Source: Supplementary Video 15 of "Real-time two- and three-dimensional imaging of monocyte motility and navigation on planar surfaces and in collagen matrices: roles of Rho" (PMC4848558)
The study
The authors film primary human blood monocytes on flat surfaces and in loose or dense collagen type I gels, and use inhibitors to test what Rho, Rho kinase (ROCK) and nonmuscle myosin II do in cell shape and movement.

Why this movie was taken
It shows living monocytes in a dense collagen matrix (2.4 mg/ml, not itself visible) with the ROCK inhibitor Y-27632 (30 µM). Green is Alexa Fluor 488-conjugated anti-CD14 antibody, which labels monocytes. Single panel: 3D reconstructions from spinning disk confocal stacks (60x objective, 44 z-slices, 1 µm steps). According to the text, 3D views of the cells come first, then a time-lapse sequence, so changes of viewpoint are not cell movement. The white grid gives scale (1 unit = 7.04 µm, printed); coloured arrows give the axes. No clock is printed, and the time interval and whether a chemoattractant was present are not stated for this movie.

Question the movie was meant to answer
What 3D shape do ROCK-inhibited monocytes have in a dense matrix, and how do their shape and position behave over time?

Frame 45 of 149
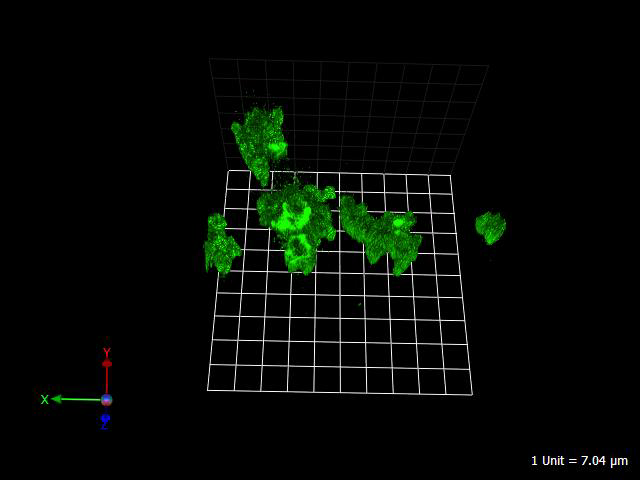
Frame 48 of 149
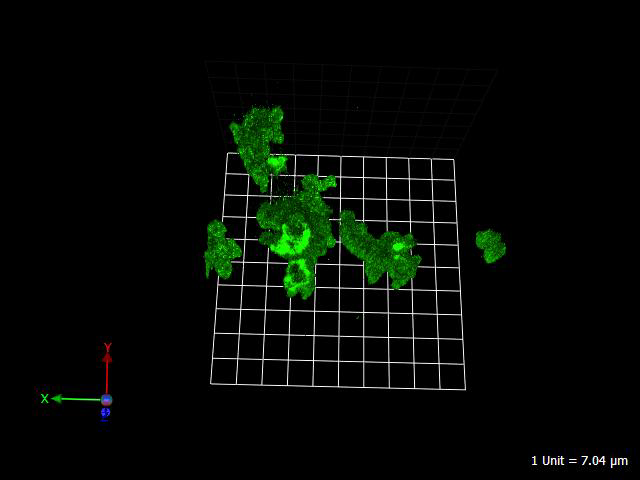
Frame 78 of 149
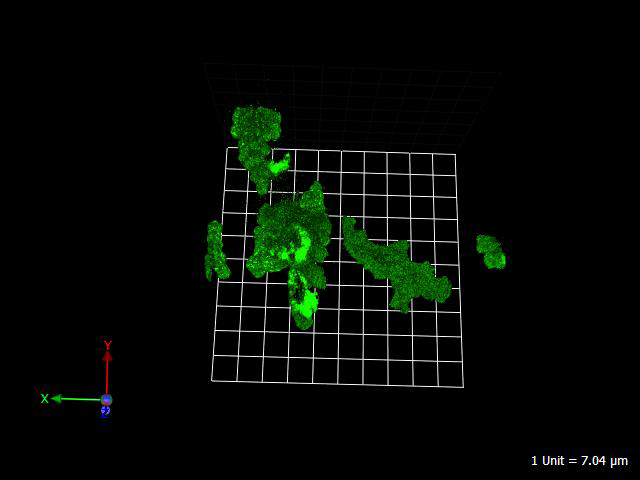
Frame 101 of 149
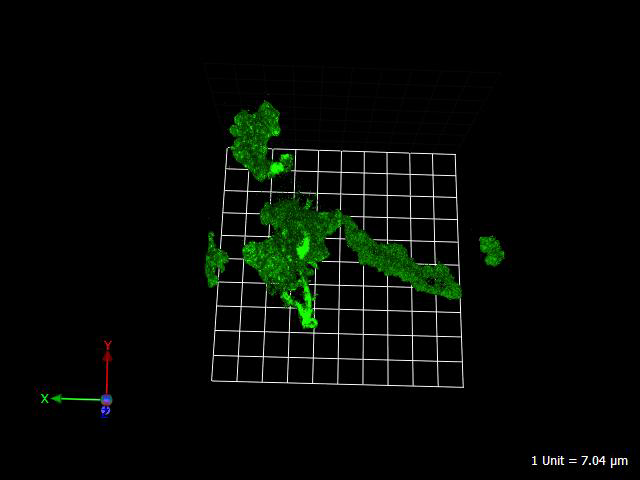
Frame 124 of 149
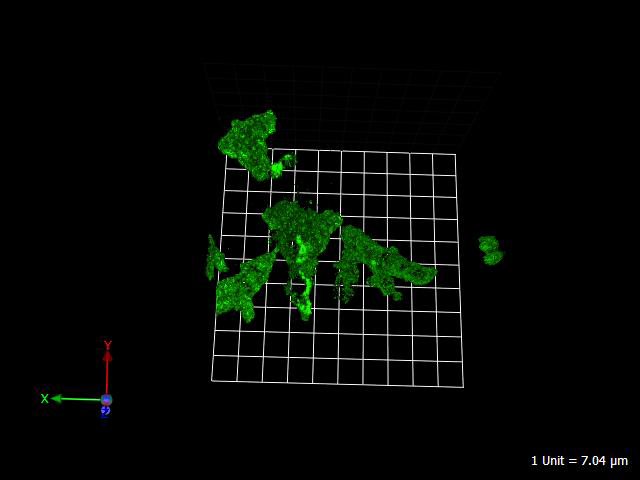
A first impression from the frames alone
A ROCK-inhibited monocyte apparently travels about 30 µm beneath a near-stationary neighbour in dense collagen. The prong of the deep cell shrinks on one side of the near body. A coarsely and brightly labelled lobed cell spreads from under the other side (78-109), then separates as an elongated body (113 onward). The clearest change lies between 109 and 113, from a broad lobed mass to a tapered strip, so the exit looks stepwise rather than steady. ROCK-myosin II normally helps rear retraction and body squeezing. Substantial relocation with ROCK inhibited suggests that residual contraction, protrusion-driven pulling or a local low-resistance path is enough. That it is the same cell is inferred from matching depth and label texture, because the crossing is hidden in the top view.

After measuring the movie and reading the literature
One ROCK-blocked monocyte relocated while its neighbours stayed
In a dense collagen gel where blocking the enzyme ROCK is said to leave monocytes stuck, one of six separate objects in the field, lying at the lowest level of the imaged block, very probably slid out from beneath a cell clump and shifted about 30 µm in under half an hour, by a mechanism this movie cannot show.

First, what could not be tested. After the opening rotation the movie has one viewpoint, so the crossing under the clump is never seen. The collagen, the glass and ROCK activity are not shown, and no other movie has this condition. This is one cell in one movie.

The paper uses this field to show that ROCK-inhibited monocytes get stuck in dense collagen. Of six reconstructed objects, one relocated. The upper-left and small right cells shift 1.4 and 0.2 µm net over about 26 min. The right-hand cell ends 2.0 µm from its start, though its far end advances 12 µm and retracts. The left cell is cut by the field edge and shrinks in view, so its 1.6 µm is a lower bound. The clump was followed only by a lobe edge.

The mover begins as a separate body 0-12 µm above the floor of the block, below a clump that starts near 19 µm. Its visible prong shrinks from 764 to 9 pixels in 8 min while a lobe spreads out on the opposite side, next to the hidden footprint. The areas do not balance: more appears at first than the prong loses, so part of the early lobe may belong to the clump. By 14 min a separate body lies 27 µm from the starting centre, and by 26 min 35 µm.

Depth supports identity. In all five states from frame 124 on, the body has a straight edge at the field's side; at most 24 of 999 free-edge windows are as straight. Read as a cut edge, it lies 0-1.2 grid units above the floor, well below the clump. The left cell, of known height, reads correctly. The two earlier states fail this test. Same cell and real relocation: about 85%.

The claimed stepwise exit is only sampling: 14 time points with held frames.

Why it moved is unknown. Fig 7 already plots a low mean speed (about 0.5 µm/min, controls 4.4) and a few longer inhibited tracks, so an ordinary outlier is the simplest reading. Guidance by a chamber surface is possible: the cell has a broad base and later a tapered rear, and long tails in gels were seen only at the slide floor. But inhibited cells on 2D move at about 3.7 µm/min, faster than this cell's 1.3 net, and four of the five other objects reach the opposite end of the stack.

The nearest opened paper is the source itself. What is left as new is small: 'stuck' does not hold for one of six objects in its own example.

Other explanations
1) Movement along a chamber surface, about 35%. FOR: broad base at Z near 0, floor-level depth, tapered rear at 124-141; the authors saw long tails in gels only on contact with the slide floor. AGAINST: surface never marked and collagen invisible; a flat base may be stack truncation; 2D speed under Y-27632 in Fig 2C is about 3.7 µm/min, well above this cell's 1.3 net; 4 of the 5 other objects reach the opposite end of the stack (Z 6.4-6.7) without net relocation in those tracked, and that end could equally be the glass. The paper is also inconsistent on 2D: Results say velocity unaffected by Y-27632, Discussion says ROCK and myosin inhibitors cut it by about 40%.
2) Lobe of the clump, or a third cell from it, about 8%. FOR: clump hull is 1.8 times the upper-left cell's; the area mismatch above. AGAINST: emerged body at Z 0-1.2, clump from 2.7; by eye both clump parts remain.
3) A new cell from below the stack, about 5%: not excluded; would need coincident timing and place.
4) Rendering, drift or splice artefact, about 2%: fixed grid; two compact neighbours shift 0.2-1.4 µm.
5) Incomplete ROCK inhibition in this cell: untestable here. The first reader's residual-contraction and protrusion-pulling ideas have no direct evidence.

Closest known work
PMC4848558 (source, opened), the nearest: same cells, drug and gel; velocity strongly reduced but not zero, with a few longer tracks. Left as new: only a 3D description of one cell moving about 30 µm at the bottom of the stack, in the very field cited for 'stuck'.
PMC5936769 (opened, passages): Y27632 strongly inhibits human monocyte-derived dendritic cells in fibrillar collagen I, including 4 mg/ml, but not in gelled collagen I or Matrigel. Same: ROCK need depends on matrix architecture. Differs: cell type, percentage-migrating readout. Its fibrillar-gel result goes against easy movement here.
PMC12307229 (opened, introductory passages only): central actin pushes paths open in dense surroundings; mechanistic lead, no ROCK test seen.
PMC4796365 (abstract only): Arp2/3 actin helps dendritic cells pass constrictions; a lead.

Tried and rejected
Label texture as depth cue: high-pass SD 23-33, the clump as high as the deep cell; not used. Specks as floor marker: two best at Z 0.3-0.5, too few. Stepwise exit: sampling. Boundary-dependence as lead explanation: lowered, because most stuck objects touch the other stack end and the 2D speed is higher. Search for glass-gel interface work on leukocytes: nothing close.

